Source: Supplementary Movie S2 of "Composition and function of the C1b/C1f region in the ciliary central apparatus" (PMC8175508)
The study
The authors use the ciliate Tetrahymena thermophila to identify proteins of C1b/C1f, projections on the central microtubules of motile cilia, and to test what those proteins do by deleting or reducing their genes.

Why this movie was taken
It belongs to a set comparing ciliary beating in wild-type and mutant cells. Most likely filmed here is a CFAP69-KO cell, in which the gene for the ciliary protein Cfap69 is deleted. It is a high-speed video in greyscale, with no fluorescent marker named. Single panel, 250 by 250 pixels, 134 frames, showing part of one cell with cilia projecting from its edge. No clock or scale bar is visible in the frames seen; frame rate and pixel size are not given here.

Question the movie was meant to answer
How do individual cilia move in this strain, in path, shape and relation to neighbouring cilia?

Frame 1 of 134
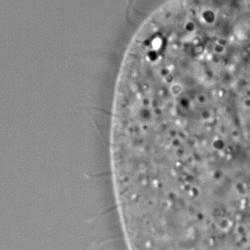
This is the flank of a Tetrahymena cell, a ciliate that swims and feeds by beating rows of cilia anchored in its cortex by basal bodies. Each cilium is driven by dynein motors that slide nine outer doublet microtubules past one another. In current models, the central pair and its projections, including C1b and C1f, act through the radial spokes to help decide which dyneins pull and when. A wild-type cilium normally makes a fairly straight, sweeping power stroke, then a bent recovery stroke closer to the surface, with neighbours slightly out of step so that waves pass along the row. If this is the CFAP69 knockout, as seems likely, the movie tests how far that pattern survives without Cfap69.

The cell still builds cilia of appreciable length, and they stand at different postures along its edge: one is nearly straight and oblique, another projects outward with a hooked tip, and those farther along the flank are gently curved. They could be at different beat phases, but one frame cannot separate staggered beating from immobility or poor coordination. Fainter cilia are probably out of focus or moving. The cortex is smooth and intact, and the cytoplasm is packed with vesicles and refractile granules.

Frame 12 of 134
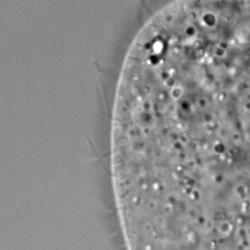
The cilia are beating: motors in the axonemes are still bending them through a wide arc, which rules out the immobility left open in the first note. On the mid and lower flank, cilia that stood outward or leaned away from the rounded end swing toward it, staying fairly extended for much of the way, and the mid-flank cilium lies almost along the cortex by frames 10–12. This resembles a power stroke.

The return half is already visible in two others. An upper-flank cilium that reached the cortex by about frame 8 turns its base outward by 10 and is hooked now. Just below the mid-flank, a cilium that leaned at the start bends out at its base by about 5–7 and now crosses a lower neighbour that is still sweeping. The crossing therefore shows neighbours in opposite halves of the beat, perhaps in adjacent rows. The bent return supports reading the extended swing as the power stroke.

The lowest cilia have nearly vanished against the cortex, bent close to it or out of focus. Granules and cortex shift slightly together, opposite to the swing, which could be recoil or passive drift and is not cytoplasmic streaming.

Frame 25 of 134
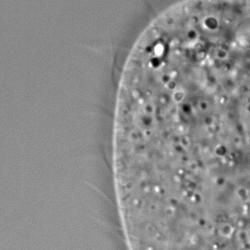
The cilia now go through the return half of the beat one after another. After leaning toward the rounded end, the lower-flank and then the mid-flank cilium turn outward at the base while the outer shaft still points the old way, making a hook (about frames 16 and 18–19). The hook then moves to the tip and opens into a nearly straight, outward posture. By the current frame upper-flank and lower-flank cilia lean toward the rounded end again, extended or gently curved. Dynein sliding therefore still switches and produces bends that probably travel from base to tip.

The upper-flank cilium hooked first (11–14), then the lower-flank and finally the mid-flank one, so neighbours are offset but not in simple order along the row. The cilium just below the mid-flank is out of step: its return began near frame 5, and it straightens only by about 19–20 and still points outward at 24, when its lower neighbour is well into the next sweep. Whether these returns are abnormal needs the wild-type comparison.

The cortex and granules keep drifting slightly together without obvious reversal, so recoil from a single stroke is less likely than slow drift or net thrust.

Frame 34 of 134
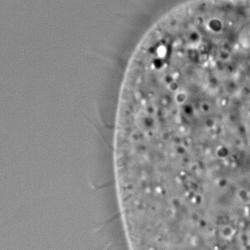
The cilia begin another return, and this time the order can be compared with the last. The upper-flank cilium, which lay along the cortex near frame 26, swings its base outward while its outer shaft still points toward the rounded end, and is hooked by 28–30. The lower-flank cilium becomes L-shaped at about 32–33 and already carries its bend near the tip, while the mid-flank cilium is only now L-shaped, its lower part standing straight out from the cortex. Each shows a new bend starting near the base and travelling outward, with the tip lagging.

Upper, lower, then mid-flank is the same order as in the previous return, about 16 frames earlier, so these three keep their relative timing for one cycle. The cilium between mid- and lower flank does not share it: it leans toward the rounded end, extended, while both neighbours are bent back. The lowest clear cilium is already tilted away, as if ready for the next swing. Each cilium cycles competently, but not all of them fit one wave.

The cell body continues its slow, one-way drift.

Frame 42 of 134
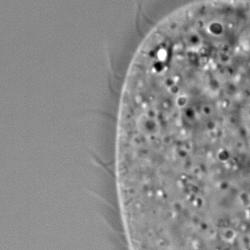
The mid and lower flank now straighten in sequence. The lower-flank cilium, whose bend was already at its tip, points straight outward by about frame 37; the mid-flank cilium stays folded for several more frames and is straight by 41. By then the lower cilia already lean toward the rounded end. An upper-flank cilium sweeps from an extended lean to lie almost along the cortex by 40, and a basal bend suggests its return is starting.

The cilium between the mid- and lower-flank ones breaks the order. It leaned toward the rounded end until about 36 and now turns its base outward, starting a return while both neighbours sweep. Staggered dynein switching of this kind resembles a local metachronal sequence, perhaps helped by fluid coupling as in other ciliated systems, but not one wave along the whole row.

In Tetrahymena the effective stroke is normally quick and the recovery slower (PMC12517402). Here that contrast is not evident: the upper sweep takes about eight frames from the outward posture, and the returns of its neighbours about seven to ten. The body keeps drifting opposite to the extended swing, so net thrust remains plausible.

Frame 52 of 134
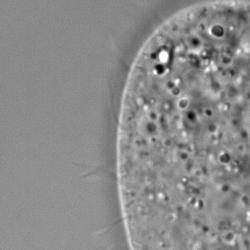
Neighbouring cilia now sit in opposite halves of the beat. The mid-flank cilium, which stood outward, leans over nearly straight and lies almost along the cortex by about frame 50, completing a power-type stroke. Its two lower neighbours, which cross each other, do the opposite. One was already bent outward at 42; the other leans until about 46, then swings its base out with the shaft trailing. Both hooks reach the tip near 50–51, and the two unfold together to point outward by 52. Nearer the rounded end, a hooked cilium opens a little earlier, by 47–48, and is already leaning over as it fades from view.

The two crossing cilia were out of step in the previous cycle and are briefly aligned now, because the lower one completes its return much faster. Each axoneme therefore seems to switch its dyneins on its own schedule, which weakens the idea of a wave passing steadily along the flank. They cross without visibly stalling and may belong to neighbouring rows at different depths.

The mid-flank sweep takes about nine frames and the faster lower return six or seven, so a fast power stroke is still not evident. The cell keeps drifting opposite to the sweep.

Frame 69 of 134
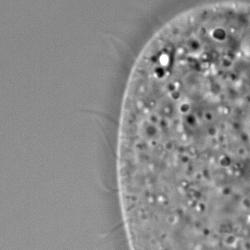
The cilia no longer take equal times over a beat. The lowest clear cilium, tilted away from the rounded end at the start, swings outward and over while nearly straight, and by the current frame is tilted away again. It held a similar posture near frame 34, so its cycle takes about 18 frames. The upper-flank cilium hooks again at 61–65, about 18 frames after its last hook.

The mid-flank cilium is slower this time: it stays along the cortex until about 57, is L-shaped at 61 and straight by 67–68, some 26 frames after its previous L-shape, against about 16 before. Its bending from base to tip still takes only nine or ten frames, so the added time is mostly spent near the cortex. The cilium just below it has not finished a cycle; it stands outward until about 58 and leans, extended, through the current frame. Farther down, the lower-flank cilium is now L-shaped, base out and shaft trailing, about 20 frames after the last time.

The earlier lower-first order therefore dissolves because neighbours differ in cycle length, so their phases slip. The body's drift opposite to the extended swing continues.

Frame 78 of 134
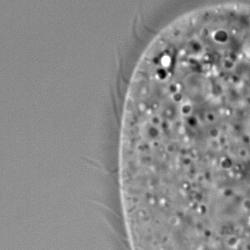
Power strokes now pass over most of the flank. The upper- and mid-flank cilia go first, swinging from an outward posture to lie almost along the cortex over about seven to nine frames, fairly straight for much of the way. Meanwhile the L-shaped lower-flank cilium finishes its return: its bend moves into the tip and disappears, leaving it nearly straight by frames 73–74, and it then leans over in turn. This is the clearest sign yet that a bend travels outward and is cleared before the next sweep. The lowest cilium sweeps almost together with it, so phase does not change evenly along the row.

The slow cilium just below the mid-flank does the opposite. After a long lean it turns its base outward at about 74–75 and now forms a V across its sweeping lower neighbour, roughly 36 frames after its previous return began. By now cilia at the rounded end are also bent near their bases, probably starting to return.

In forward-swimming Tetrahymena the power stroke points rearward, so the rounded end is probably posterior unless this cell is swimming in reverse. The cell body still drifts slightly away from that end.

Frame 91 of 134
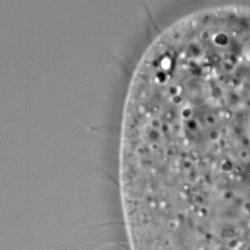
The cilia run through their recovery strokes, but not in a simple sequence along the row. Near the rounded end a bent cilium opens outward first, and by the current frame it leans over again, nearly straight. On the lower flank a cilium finishes its sweep, becomes L-shaped by about frame 85, carries its bend to the tip by 87 and is almost straight by 89. A mid-flank cilium between them lags: it is still turning out from the cortex at 85–87 and keeps a hooked tip now.

The same outward passage of the bend in separate cilia supports dynein switching that spreads from base to tip. The lower L-shape recurs about 16 frames after a similar one at frame 69, close to the earlier period estimate.

Mid-flank cilia were already along the cortex at frame 78, so some probably dwell there before returning. The orderly power stroke described last time therefore does not guarantee an orderly return. Whether this reflects loss of Cfap69 or normal variation needs the wild-type movie. The cell's slow drift continues.

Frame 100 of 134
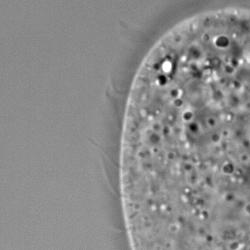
The cilia near the rounded end now start their returns in order down the upper flank. A cilium at the rounded end bends near its base by about frames 93–95, and the bend moves toward the tip by 99–100. The upper-flank cilium sweeps down along the cortex by about 96, bends next and is L-shaped now, while mid- and lower-flank cilia still lean, extended. The lowest clear cilium is an exception, already turning its base out again about 18 frames after its last return. Dynein switching is therefore staggered over part of the row, but not as one wave.

The lagging mid-flank cilium loses its hooked tip, stands nearly straight outward at 92–93, leans at about 45 degrees by 97 and approaches the cortex by 100, so its late return does not stop it completing the next stroke. The two cilia below it stay inclined for most of the interval, which suggests that waiting after the sweep varies among neighbours.

The basal bend at the rounded end recurs about 15–17 frames after frame 78, close to the period of the lowest cilium. The body's slow drift continues.

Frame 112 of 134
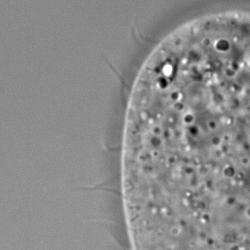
The cilia pass through another round of returns, each on its own timetable. The upper-flank cilium that was L-shaped at frame 100 shifts its bend to the tip by 102 and stands outward by 104, and cilia there lean toward the rounded end again by 110. Two lower-flank cilia swing out at their bases around 104–106; the lower is straight by about 111 and the other, the slow one, has nearly unfolded. Above them the mid-flank cilium has lain near the cortex and is only now L-shaped.

The delays reflect different cycle lengths. The mid-flank L-shape comes about 24 frames after its last and took about 26 the two times before. The slow cilium below it began this return about 30 frames after the previous one, and the lower-flank cilium about 20 after its own. The lowest cilium and the rounded end repeat after roughly 15–18. The mid-flank cilium still needs only eight to ten frames to return, so much of its extra time is a wait after the sweep. Base-to-tip bending remains intact. In Chlamydomonas, loss of C1b halves beat frequency without changing waveform (PMC7999657). Whether the slow cilia here reflect Cfap69 loss needs the wild-type comparison. Body drift continues.

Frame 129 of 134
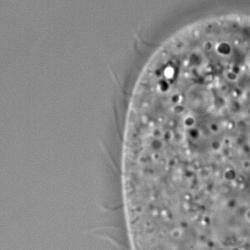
The cilia return in a clear local sequence, now running up the flank toward the rounded end. A lower-flank cilium already stands outward at frame 112; the slow cilium above it is straight by about 113–114, the L-shaped mid-flank one by 117, and the upper-flank one becomes L-shaped at 117–118 and straightens by 121. Each then leans over in turn. A delay travelling the same way as the power stroke resembles a symplectic metachronal wave. Because these cilia have had different cycle lengths, though, the alignment may be a passing coincidence of phases. The rounded-end cilium does not simply continue it, because it unfolds slightly before its upper-flank neighbour.

Once L-shaped, the mid-flank cilium needs only about six frames to straighten, so its longer cycles probably come from waiting near the cortex, where it lies again now. The slow cilium below it waits differently, leaning outward at a fixed slope from about 119 to the current frame.

The rounded-end hook recurs after about 17 frames, while the lower-flank cilium is now L-shaped again, about 22 frames after its last. Individual beating therefore remains robust, but phase between neighbours still shifts from cycle to cycle. Slow body drift opposite to the sweep continues.

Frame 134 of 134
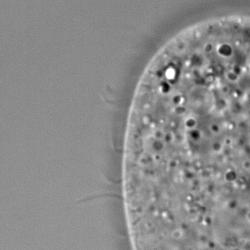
The cilia return again, but the delay now closes in on the mid-flank from both sides. The lower-flank cilium carries its bend to the tip and opens to nearly straight in about three or four frames, tilted slightly away from the rounded end. The rounded-end cilium unhooks at the same time and fades, probably leaving focus. The upper-flank cilium and the slow one below the mid-flank bend at their bases next, and the mid-flank cilium, lying along the cortex, becomes L-shaped last.

This makes the symplectic sequence of the previous note look transient. The mid-flank cilium took about 23 frames between L-shapes and its upper neighbour about 15, so it slipped from leading to slightly trailing. The slow cilium began this return about 27 frames after its last. Variable waiting after the sweep probably causes much of the slip, since the mid-flank unfolding is fast.

Over the whole movie, each axoneme keeps switching its dyneins and clearing bends from base to tip, but neighbours run at different rates, from about 17–18 frames per beat for the lowest clear cilium to about 30 for the slow one. Attributing that to Cfap69 loss needs a matched wild-type measurement. The slight body drift continues.

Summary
Each cilium on this Tetrahymena flank beats because dyneins slide the axoneme's doublets; in current models, central-apparatus projections help set which dyneins pull. The cilia swing fairly straight toward the rounded end (frames 1–12, 69–78), apparently the power stroke, and end near the cortex or leaning over it. They return by swinging the base out while the shaft trails, making a hook or L-shape (34, 69, 100, 134). The bend moves to the tip and clears, usually within about four to seven frames of the L-shape, up to ten in one slow cilium.

Neighbours do not share one beat period. Followed by their bases, the lowest clear cilium repeats every 17–18 frames and the upper flank every 15–20. A lower-flank cilium takes 15–23. The mid-flank cilium took about 16 at first and then 23–27, and the cilium just below it about 27–36. Phases therefore slip. Three cilia kept the same order over one cycle (12–34), a sequence ran up the flank at 111–121, and it had dissolved by 134. Beating never stopped, and the cell drifted steadily opposite to the sweep.

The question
The movie answers this fairly well for path and shape: cilia are extended in the sweep and bent in the return, with the bend passing from base to tip (69–74, 110–117). The sweep is not clearly faster than the return: both often take seven to ten frames, whereas in Tetrahymena the effective stroke is normally the quicker (PMC12517402). Neighbours beat at different rates, so no wave order holds throughout.

In the paper's presumed wild-type movie, returning cilia lie almost flat against the cortex, some seen nearly end-on, whereas here hooks stand well out. Similar postures there recur about every 15 frames over much of the visible flank. This suggests altered return and looser coordination here, but it compares one cell each, with unknown frame rates, possibly different viewing planes and a strain identity that is only probable. No feature can be firmly assigned to Cfap69 loss. Beat frequency and speed cannot be given, and sideways motion is not resolved.

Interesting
First, cycle length may vary largely because cilia wait after the sweep. The mid-flank cilium's return always took eight to ten frames, while its time near the cortex rose from about four frames or fewer to about eight. Regulation might then act on the switch that starts the return. The slowest cilium also unfolded slowly at times, so waiting is not the whole cause. Confidence is moderate. In Chlamydomonas, losing C1b halves beat frequency with a normal waveform (PMC7999657); tracing single cilia for many beats in wild type and mutant would test whether longer waits explain such slowing.

Second, the cell moves only about a tenth of the visible ciliary length per beat, far less than expected of a freely swimming Tetrahymena. It is probably held or compressed for filming, though weak thrust is possible. Confidence in the small drift is high, in its cause low. Tracking free swimmers and beads in the surrounding fluid would separate these.

Third, some cilia fade during the cycle while others stay sharp through a hooked return. The beat may leave the focal plane to differing degrees, or the cilia may belong to different rows. Confidence is low; high-speed imaging at several focal depths would test it.

